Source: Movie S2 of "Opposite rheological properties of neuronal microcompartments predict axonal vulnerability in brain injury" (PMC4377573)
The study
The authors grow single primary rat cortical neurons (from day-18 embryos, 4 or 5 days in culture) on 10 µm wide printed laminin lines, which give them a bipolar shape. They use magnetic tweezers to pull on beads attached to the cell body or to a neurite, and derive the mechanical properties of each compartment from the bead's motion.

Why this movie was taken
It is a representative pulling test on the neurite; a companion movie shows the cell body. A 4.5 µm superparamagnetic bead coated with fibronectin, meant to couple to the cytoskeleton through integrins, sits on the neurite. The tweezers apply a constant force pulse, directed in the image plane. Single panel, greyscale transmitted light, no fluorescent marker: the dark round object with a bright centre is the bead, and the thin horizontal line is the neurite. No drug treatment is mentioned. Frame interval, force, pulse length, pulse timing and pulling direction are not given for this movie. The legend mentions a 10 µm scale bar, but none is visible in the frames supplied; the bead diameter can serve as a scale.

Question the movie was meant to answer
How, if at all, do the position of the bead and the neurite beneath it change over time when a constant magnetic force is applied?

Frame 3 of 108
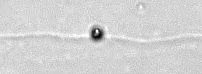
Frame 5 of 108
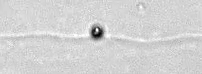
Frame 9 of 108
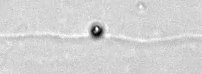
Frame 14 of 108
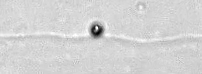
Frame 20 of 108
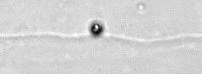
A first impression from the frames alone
One power law with an exponent near 0.5 seems to describe jump, creep and recoil, so the residual may not be permanent. The notes read the curve as a jump, slowing creep, steady creep, then partly lasting deformation. Taking load-on at about frame 2, the noted displacements also fit about 0.43 µm × (steps)^0.48. This gives 0.43, 0.73, 1.4, 2.0, 2.4, 2.7 and 3.1 µm at frames 3, 5, 14, 26, 37, 48 and 63, against roughly 0.4, 0.85, 1.5, 2.1, 2.3, 2.6 and 3.1 µm read from the movie. With release near frame 66, linear superposition of the same law, with no new parameter, predicts about 2.8, 2.3, 1.9, 1.7, 1.6 and 1.45 µm remaining at frames 67, 72, 83, 90, 97 and 108. The observed values are about 2.9, 2.2, 1.75, 1.55, 1.45 and 1.3 µm. If this holds, the neurite and its contact behave as a nearly linear material with many relaxation times. The 40% residual would then be delayed recovery, not plastic flow, and no special initial elastic element would be needed. Other cells often show weaker power laws, so a value near 0.5 would mean a strongly dissipative neurite coupling.

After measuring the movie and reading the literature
One creep law roughly predicts the bead's recoil
In the one nerve-process movie available, a pulled bead creeps roughly as the square root of time and the same curve predicts most of its recoil, so the 36-45% left at the end may be slow recovery, though permanent deformation is not ruled out.

The deciding test is missing: nobody can say from this movie whether the bead's final offset is permanent, because recovery was filmed for fewer frames (42) than the pull (64), in one neurite, with one pulse.

Within that limit, the first reader's outline holds approximately. When the magnet is on, the bead moves away from the neurite axis quickly, then more slowly; on release it springs back part of the way. Three trackers give loading exponents of 0.42-0.46. With load-on fixed at frame 2, the loading fit predicts recovery within 0.2-0.5 px of a 10 px excursion, closer than standard-linear, Burgers or logarithmic creep in the variants printed. A joint fit with a plastic term puts its share between -15% and +4%.

The law is not exact. Burgers fits the loading better, and freeing the load-on time removes the advantage in one tracker. The bead speeds up after about frame 46, and recovery alone gives lower exponents. Three of six plastic-share intervals lie below zero, and a plateau fits recovery as well. The soma movie fails the rule, 0 of 1, recoiling much more than predicted, though its track is limited by saturation and drift. The paper's own plotted curve also recovers more than predicted.

The claim of a strongly dissipative neurite does not follow. The soma bead's raw exponent is 0.36-0.41 against 0.44 here. The curve also mixes bending with motion of bead and adhesion: flanks 12-15 px away rise about a third as far, and the part under the bead is hidden. Because flanks keep as large a fraction of their rise as the bead does, bead sliding alone does not explain the offset.

The paper fits creep with a power law and plots one recovery but, in the text read, does not analyse it. Its supplement makes neurite strain nearly the square of displacement, turning 0.44 into 0.89 here. Linear superposition of that strain would leave about 90% of displacement, not about 40%, unless tension or adhesion pulls the neurite back. Part of the reported soma-neurite contrast may therefore be geometric; this is inference from one movie of each kind.

Creep with superposed recovery and a plastic term is established for beads on other cells, so this is a new case of a known kind.

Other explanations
1) Partly plastic or slipping contact, about 0.3. For: late acceleration; near flanks lag the bead (rise ratio 0.39 to 0.30, 0.47 to 0.36, 0.24 to 0.19 early to late); a plateau fits recovery. Against: other strips hardly lag (0.21 to 0.19; 0.12 to 0.14); plastic share near zero or negative; flanks keep 44-66% of their rise, as much as or more than the bead's 36-45%, which does not suit an offset made only by the bead sliding off the neurite. The neurite under the bead is hidden and the halo may contaminate near strips.
2) Burgers, jump plus viscous flow, about 0.1. For: best loading fit. Against: predicts 5.6-5.8 px at frame 108 vs 3.6-4.6 observed.
3) The paper's geometric strain (nearly d squared, constant stress) under linear superposition, under 0.05: predicts 89-93% of displacement left, RMS about 4 px. A d-cubed string does worse. Rest tension or adhesion pulling the neurite back would escape this test.
4) Artefact as the source of the main shape, about 0.05. Difference bursts near frames 1-3, 30, 60 and 90 look like codec keyframes; the first overlaps load-on, so the earliest points are the least safe; none falls at release. Trackers agree on shape but differ by about 0.9 px late.

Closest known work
Nearest: PMC11935143 (opened, passages). Same equation: power-law creep, superposed recovery, plastic term, for beads on adherent cells, with positive and negative plastic compliance. Differs: not neurites.
PMC4377573 (source, opened): same movie and power-law creep; differs in geometric neurite strain and no recovery test.
PMC7417586 (opened, passages): 4.5 µm fibronectin beads, magnetic tweezers, superposed recovery; incomplete recovery in collagen gels. It cites Bonakdar 2016, Mechanical plasticity of cells (not found in search, not opened).
PMC7190353 (opened, passages): chick axons as viscoelastic solids with rest tension and reversible stretch; strain steps, not creep.
What is left as new: applying the held-out recovery test to one neurite, and the strain-definition point.

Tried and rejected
Standard-linear, Burgers, jumpless Burgers, Maxwell, log, and power law plus elastic step: the step was 0-0.23 px with load-on at frame 2 but 0.9-1.3 px with load-on free near frame 3, so a small step is not excluded. Ridge tracing of the neurite was clipped by its window and discarded. First soma track was clipped and redone. Superposition in d squared and d cubed rejected. The reader's µm scale replaced.

